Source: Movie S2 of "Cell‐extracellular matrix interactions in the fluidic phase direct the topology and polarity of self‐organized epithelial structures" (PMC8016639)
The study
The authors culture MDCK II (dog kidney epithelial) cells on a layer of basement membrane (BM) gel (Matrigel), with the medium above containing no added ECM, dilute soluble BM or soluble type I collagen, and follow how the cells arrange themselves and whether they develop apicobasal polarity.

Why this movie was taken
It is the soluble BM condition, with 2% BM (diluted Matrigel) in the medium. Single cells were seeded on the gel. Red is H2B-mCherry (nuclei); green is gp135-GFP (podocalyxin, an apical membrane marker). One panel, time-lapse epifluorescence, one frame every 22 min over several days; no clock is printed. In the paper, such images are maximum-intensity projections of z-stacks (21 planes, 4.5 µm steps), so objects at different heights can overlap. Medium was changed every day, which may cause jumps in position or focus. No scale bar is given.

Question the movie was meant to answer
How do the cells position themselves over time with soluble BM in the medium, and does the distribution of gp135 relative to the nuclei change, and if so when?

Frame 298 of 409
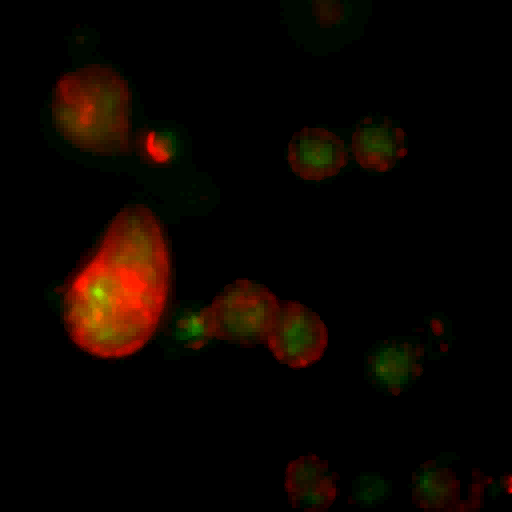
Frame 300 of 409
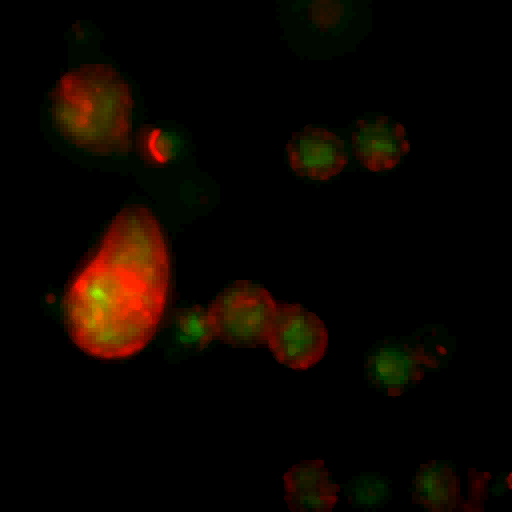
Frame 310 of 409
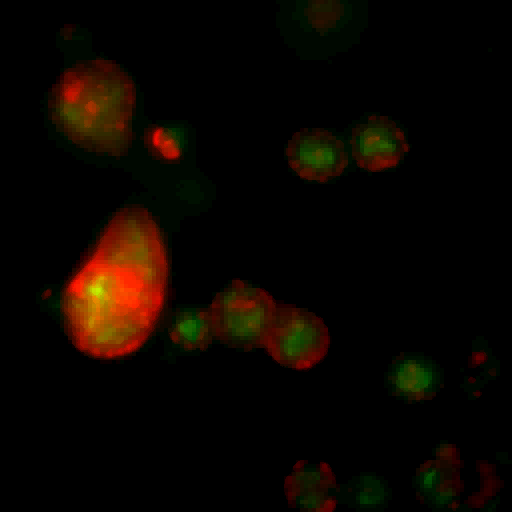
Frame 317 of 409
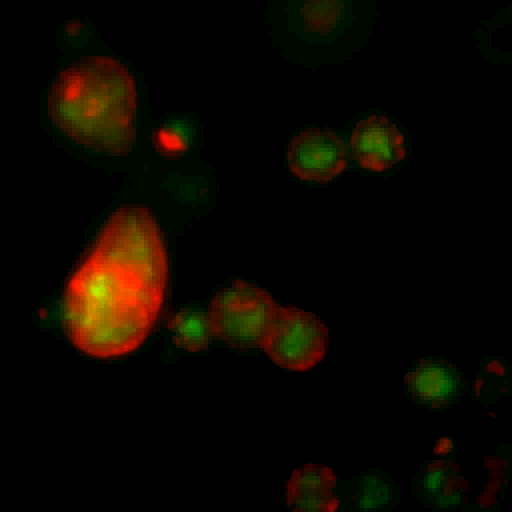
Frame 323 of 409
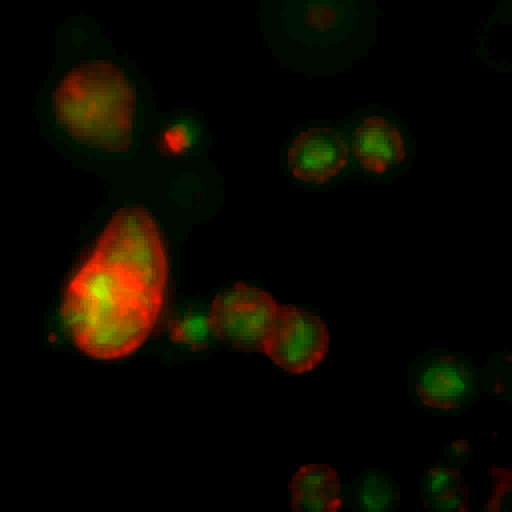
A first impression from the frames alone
A small, non-inverted group appears to travel with its gp135 side in front, turning as its polarity axis turns. Seen: relative to stable neighbours, the group moves away from the assembly toward the right-hand pair from about frame 280 to 348, pauses, and moves again from about 362 to 409. In most sampled frames gp135 lies on the side facing the direction of travel and nuclei lie behind: up and outward around 317-339, then down and outward around 374-409. Earlier notes recorded rotation and lack of inversion but did not relate the axis to movement. Established: apical-out epithelial groups from some tumours can migrate collectively. Inference: the nucleus-to-gp135 axis may be a front-rear axis, or a rear-positioned nucleus and forward membrane may simply project this way. Counter-evidence: another bright-nucleus group near the bottom right had gp135 trailing around frame 253.

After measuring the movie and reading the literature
One small cell group moves nuclei-last
In one small group of kidney cells, the nuclei mostly stayed behind and a ball carrying an apical-membrane marker mostly lay ahead as it moved (13 of 15 time blocks), but this was one group, other tracked groups showed no such rule, and whether the marker side steers the movement was not shown.

What could not be tested comes first. There is no actin, adhesion or basal marker and no z-stack, so neither where this group pushes nor whether its gp135 ball is enclosed can be known. Everything positive below concerns one group.

In the soluble basement-membrane movie, a small bright-nucleus group leaves the upper-left assembly and travels toward two cysts. I tracked it in every frame from 284 to 409. Neighbour regions drift 1-4 px per segment; the group moves about 50 px before the stage jump at frame 349 and 53 px after. gp135 mostly lies ahead: in 13 of 15 separate 8-frame blocks, motion falls within 60 degrees of the nucleus-to-gp135 axis, mean cosine 0.73. Axis and motion both point up and right, then down and right. Right after the jump, however, the group slid backwards with gp135 trailing.

Steering is not shown. Shifting the axis in time predicts gp135-side motion as well in 8 of 8 tests (p=0.13-0.76); midpoint tests are mixed, and nuclear tests pass but share noise with the axis. The axis comes slightly later than motion before the jump and slightly earlier after it. Bearing to the neighbouring cysts does nearly as well: 12 of 15 blocks, cosine 0.66; yet axis deviations from that bearing do track motion after the jump. Elsewhere there is no rule: 39 other tracks average 0.13, and of the 26 with off-centre gp135 only 13 are positive. Green-red offset in a neighbouring cyst was sizeable but opposite to the later axis.

The structure hints at a cyst. While attached, at frames 254-268, two crescents appear on opposite sides of a gp135 ball; at 270-274 they meet on one side. Lobe counting did not confirm two nuclei (one lobe in 12 of 13 frames). If the ball is a lumen or vacuole, 'gp135 in front' largely restates 'nuclei behind', familiar from other migrating cells. That is inference.

The source paper reports merging, polarisation timing and inward gp135, not this relation (text; Figs 2 and 4; supplement). The nearest opened work is a review of apical-out clusters and partly inverted MDCK spheroids that migrate collectively; podocalyxin at leading edges is known in A549 cells.

My commitment: real alignment in one group. Most likely (45%) a small cyst moving nuclei-last; coincidence 30%; a gp135-defined steering axis about 8%. Many such groups, imaged confocally with an actin marker, would decide.

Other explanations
1. Coincidence of two slowly varying directions, about 30%. For: one group, few turns, 8 of 8 gp135-centroid shift tests non-significant, 13 of 26 eccentric tracks positive. Against: 13 of 15 blocks aligned; nuclear and some midpoint tests pass; both directions go up, then down.
2. Motion set by the right-hand pair, about 12% as the whole account. For: bearing to the pair predicts motion almost as well (12 of 15 blocks, mean cosine 0.66, versus 13 of 15 and 0.73). Against: axis deviation from that bearing correlates with motion deviation, r=0.60 over all 15 blocks, 0.71 without 349, 0.88 after the jump without 349 (n=6), but only 0.2 before it (n=8).
3. A true gp135-defined front that steers, about 8%. For: alignment; 2-4 frame axis lead after 357. Against: axis later by 2 frames before the jump, backward run, shift tests, no repeat.
4. Drift, channel shift or disturbance at the jump, about 5%. Drift is far below travel. Green-red offset in a round neighbour was 2-3.5 px up before the jump and about 8-13 px up after, large against a 9-15 px axis. Faint rings, cropped window and shape make this a poor registration test. After the jump it points opposite to the group's downward axis, so cannot create it; before the jump it could add a little upward tilt.

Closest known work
Nearest opened: PMC10984280 (passages opened), a review of inverted polarity: apical-out tumour spheres migrate as collective amoeboid clusters with a rear contractile actomyosin cap, and beta1-integrin-depleted MDCK spheroids with partial inversion invade Matrigel. Same: small epithelial groups move as units. Differs: apical membrane is outward or inverted, with no eccentric gp135 ball in front. Left as new: one unperturbed MDCK group with gp135 ahead and nuclei behind in 13 of 15 blocks.
PMC3075272 (passages opened): podocalyxin enriched at leading edges of TGF-beta-treated A549 cells. Same: podocalyxin in front. Differs: spread single cells in EMT.
PMC12238380 (passages opened): MDCK lumen dynamics; cites Lu et al. 2024 on rotation of a cell doublet, not opened, a lead only.
PMC9524834 (Pages 2022): tried, not in the open collection.
PMC11609601 and PMC7463699 (rear nucleus in fibroblasts): search abstracts only.

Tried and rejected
Pair distance and channel offset in a check used a mis-centred cyst and were redone; axis-motion values there are unaffected. Nuclear-centroid motion as sole test: rejected, noise shared with the axis. Automatic tracks mix ring-shaped, overlapping and multicellular groups, so are weak controls. The bottom-right bright group (counter-example near 253) fades or leaves the field and was not trackable, so it counts neither way. Lobe counting at 246-282 did not confirm two nuclei.

